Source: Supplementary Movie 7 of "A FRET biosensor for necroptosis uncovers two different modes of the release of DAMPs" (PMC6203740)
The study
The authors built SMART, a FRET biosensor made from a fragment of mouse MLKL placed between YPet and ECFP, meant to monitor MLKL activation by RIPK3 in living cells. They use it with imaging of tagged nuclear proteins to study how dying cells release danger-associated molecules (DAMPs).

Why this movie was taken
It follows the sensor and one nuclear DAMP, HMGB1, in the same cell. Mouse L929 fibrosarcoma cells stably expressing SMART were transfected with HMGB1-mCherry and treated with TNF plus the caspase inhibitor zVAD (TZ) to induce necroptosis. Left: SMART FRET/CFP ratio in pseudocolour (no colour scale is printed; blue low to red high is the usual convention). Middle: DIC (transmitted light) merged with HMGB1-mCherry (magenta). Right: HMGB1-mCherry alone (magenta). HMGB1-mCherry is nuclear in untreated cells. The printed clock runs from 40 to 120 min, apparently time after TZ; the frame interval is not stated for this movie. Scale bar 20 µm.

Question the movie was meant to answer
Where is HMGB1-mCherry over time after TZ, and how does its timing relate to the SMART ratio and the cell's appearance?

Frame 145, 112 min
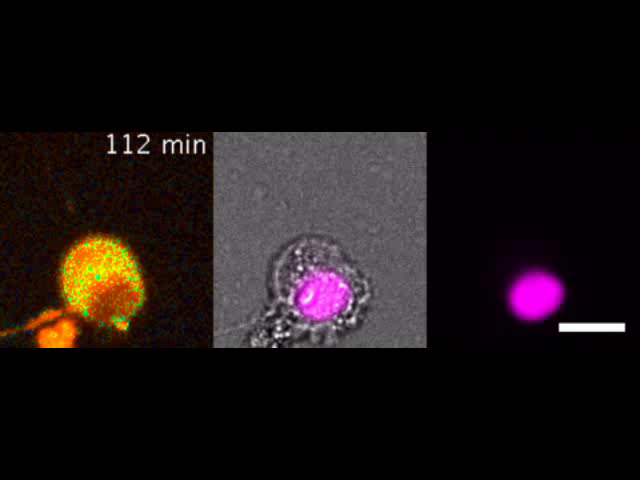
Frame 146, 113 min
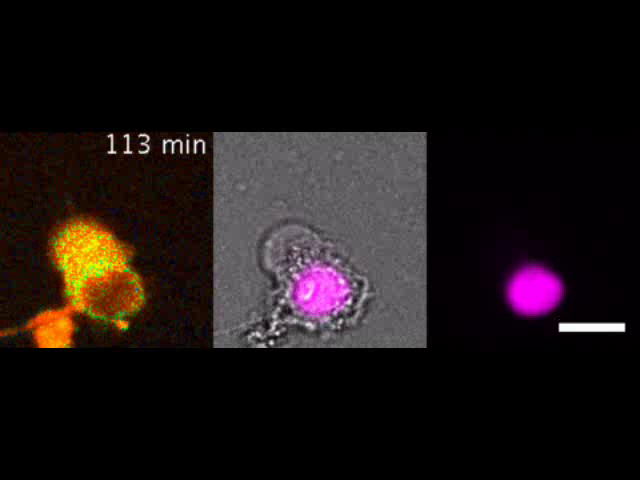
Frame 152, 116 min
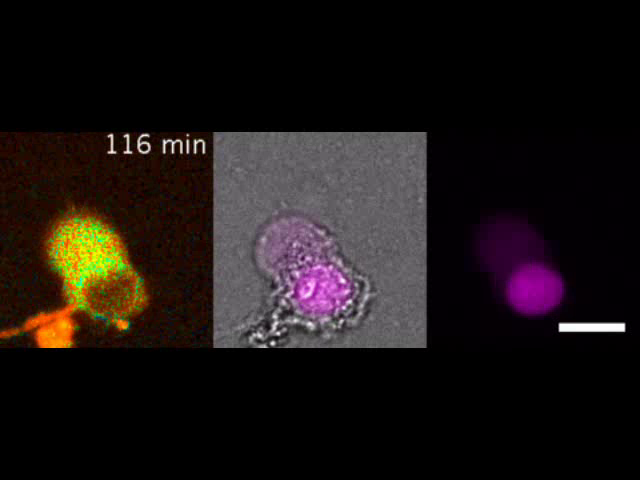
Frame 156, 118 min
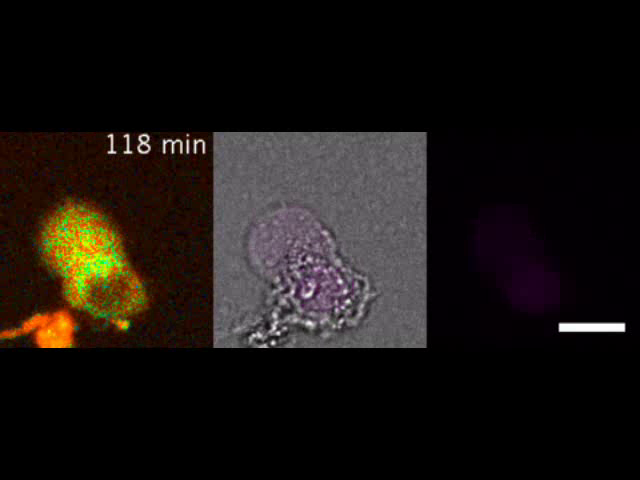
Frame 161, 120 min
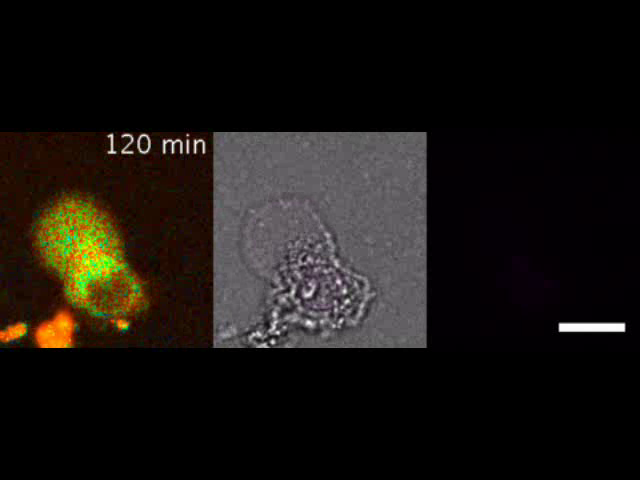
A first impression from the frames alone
HMGB1-mCherry leaves the nucleus while the sensor does not visibly enter it. Seen: between 115 and 116 min nuclear HMGB1-mCherry drops sharply and fills the bulge. By 120 min it is almost gone from both. Much SMART stays in the cytoplasm, and the nucleus remains a sensor-poor area with a recognisable outline. A large tear in both membranes should let the two proteins mix and leave together. Inference: the nuclear opening, and perhaps the plasma membrane opening, is selective. It could select by size, since SMART carries two fluorescent proteins plus an MLKL fragment and is larger than HMGB1-mCherry. Alternatively SMART is held on membranes or oligomers, or HMGB1 unbinds from chromatin and leaves through ordinary pores. The notes report both halves, but the one-way traffic is the strongest clue here to what kind of hole forms.

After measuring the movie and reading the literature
HMGB1 empties out while the sensor stays longer
In one dying mouse cell a nuclear alarm protein left the nucleus and then the cell within about five minutes while the displayed signal of a cytoplasmic sensor mostly stayed, but the one other cell imaged with both proteins showed the sensor fading first, so this does not show that the hole is selective.

The selective-hole idea cannot be decided here. Its tests (raw sensor channels, optical sections, inert proteins of graded size, bleaching) are not in the movies, and the one other cell with both proteins goes against it.

When a cell dies by necroptosis, nuclear HMGB1 spills out and acts as an alarm. The movie follows HMGB1-mCherry beside a cytoplasmic sensor, SMART. The HMGB1 half is solid: nuclear signal falls from 228 to 9 display units between 115 and 120 min, with a brief cytoplasmic rise at 116 min. The authors plot this for the same cell and conclude that the nuclear membrane fails first.

The sensor half is seen in this cell's display only. Summed brightness falls about 5% while HMGB1 loses at least 95%; local dimming is mostly dilution by swelling. Brightness over the nucleus is flat, but the gap shallows from 0.55 to 0.67 of the cytoplasm, so slow entry is not excluded. Brightness behaved like intensity earlier, when the cell rounded. Yet some pixels are clipped, the background more than doubles over the movie and turns orange, and cytoplasm above and below the nucleus blurs the gap.

Counts: HMGB1 is lost faster than sensor in 1 of 2 cells with both proteins. In Movie 8, displayed SMART fades while HMGB1 is still in the cell, before extracellular HMGB1 appears, the reverse of a sieve. Across five necroptotic cells, one per movie, displayed sensor is partly kept in 2 (Movies 7, 1) and nearly lost in 3 (Movies 5, 6, 8), with defocus as a confound. In Movie 1 it dims by about a quarter in four minutes and the nuclear gap fades from 0.62 to about 0.8. A lasting clear gap is seen in 1 of 5. By my estimate the proteins are about 52 and 70 kDa (primers), so a sieve would need a sharp cut-off.

The cautious reading, for this cell: HMGB1 was mobile and left; the sensor left more slowly. Why is untested. Some sensor may be held on MLKL assemblies, since the paper says it monitors membrane-translocated oligomers, but its even filling of the bulge looks soluble.

The nearest paper is the source itself. Fig. 8c shows the remaining sensor; I found no remark on it in the passages read, and Fig. 10 was not opened. Three searches on release size or nuclear leakage gave no paper comparing both proteins in one cell. What is left as new is a one-cell contrast, of modest interest.

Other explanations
1. Display or optics (uncalibrated ratio display, clipping, widefield blur) makes the sensor look retained and the nucleus look closed: 0.3. For: background doubles and changes hue; raw channels are not shown. Against: summed V is stable while area changes; the reference spot is stable.

2. Size-selective opening of nuclear and/or plasma membrane: 0.1. For: HMGB1 leaves the bulge while displayed SMART does not, 1 of 2 cells. Against: sizes are close by my estimate (HMGB1-mCherry about 52 kDa; SMART about 70 kDa, MLKL piece about 127 residues from primers 675F-1056R). In Movie 8 SMART display falls from 456k (frame 51) to 123k (frame 69, rebounding to 164k at frame 71) while cell HMGB1 is 57k to 54k, and extracellular HMGB1 rises only from frame 73, about 142 min: the reverse of a sieve. These sums include background, and defocus may contribute.

3. HMGB1 unbinds from chromatin and leaves through ordinary nuclear pores: 0.15, can coexist with the others. For: histone H3-mCherry stays in the nucleus (Fig. 8b), though that only shows chromatin binding. Against: a roughly 1 min half-time seems fast for about 52 kDa through intact pores (general knowledge, untested).

4. A nuclear export signal explains the sensor-poor nucleus before death (backbone 3536NES; retention of the signal in SMART not verified). It would not explain a gap after lysis.

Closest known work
PMC6203740 (opened in passages plus Figs 8, 9; the nearest): same cell and same two-step HMGB1 release. What is left is only the side-by-side contrast with the displayed sensor, one cell.

PMC6551708 (opened in passages; the authors' review): HMGB1 moves to the cytosol before plasma membrane rupture, so nuclear permeabilisation starts earlier; no sensor comparison in what I read.

PMC10657445 (opened in passages): DAMP release in necroptosis does not depend on NINJ1 in MEFs; no single-cell comparison of two proteins seen.

PMC7705454 (opened in passages; review): leaves open whether MLKL is itself a pore former.

PMC7305196 (not opened; search abstract): phosphorylated MLKL forms higher-order species and accumulates at the plasma membrane, a lead for tethering.

PMC7486936 (not opened; search abstract): HMGB1 release needs lysis in pyroptosis.

Yoon et al., cited by the reviewer, was not opened.

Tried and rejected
Repeated frames: present in pairs, harmless. Auto-gain as the cause of apparent retention: not excluded; background and one process brighten, one spot does not grow. Hue noise as a gain-free gauge of photons: rises 0.051 to 0.079 over frames 151-161, which would fit sensor loss, but was already 0.070-0.078 at other hues early on, so not diagnostic. Nucleus/cytoplasm fall 0.86 to 0.66 at frames 145-146: geometry, the bulge moves off the nucleus. Movie 1 nuclear ROI is fixed in place; values before frame 57 were contaminated and dropped, and its summed signal rises again at frames 89-91, probably from a neighbour. Movies 5 and 6: the red mask has a threshold, so loss is exaggerated; Movie 5 frames 109-111 include another cell. Movie 8: background box overlaps the cell, so unsubtracted sums were used. Movie 4: viewed only.

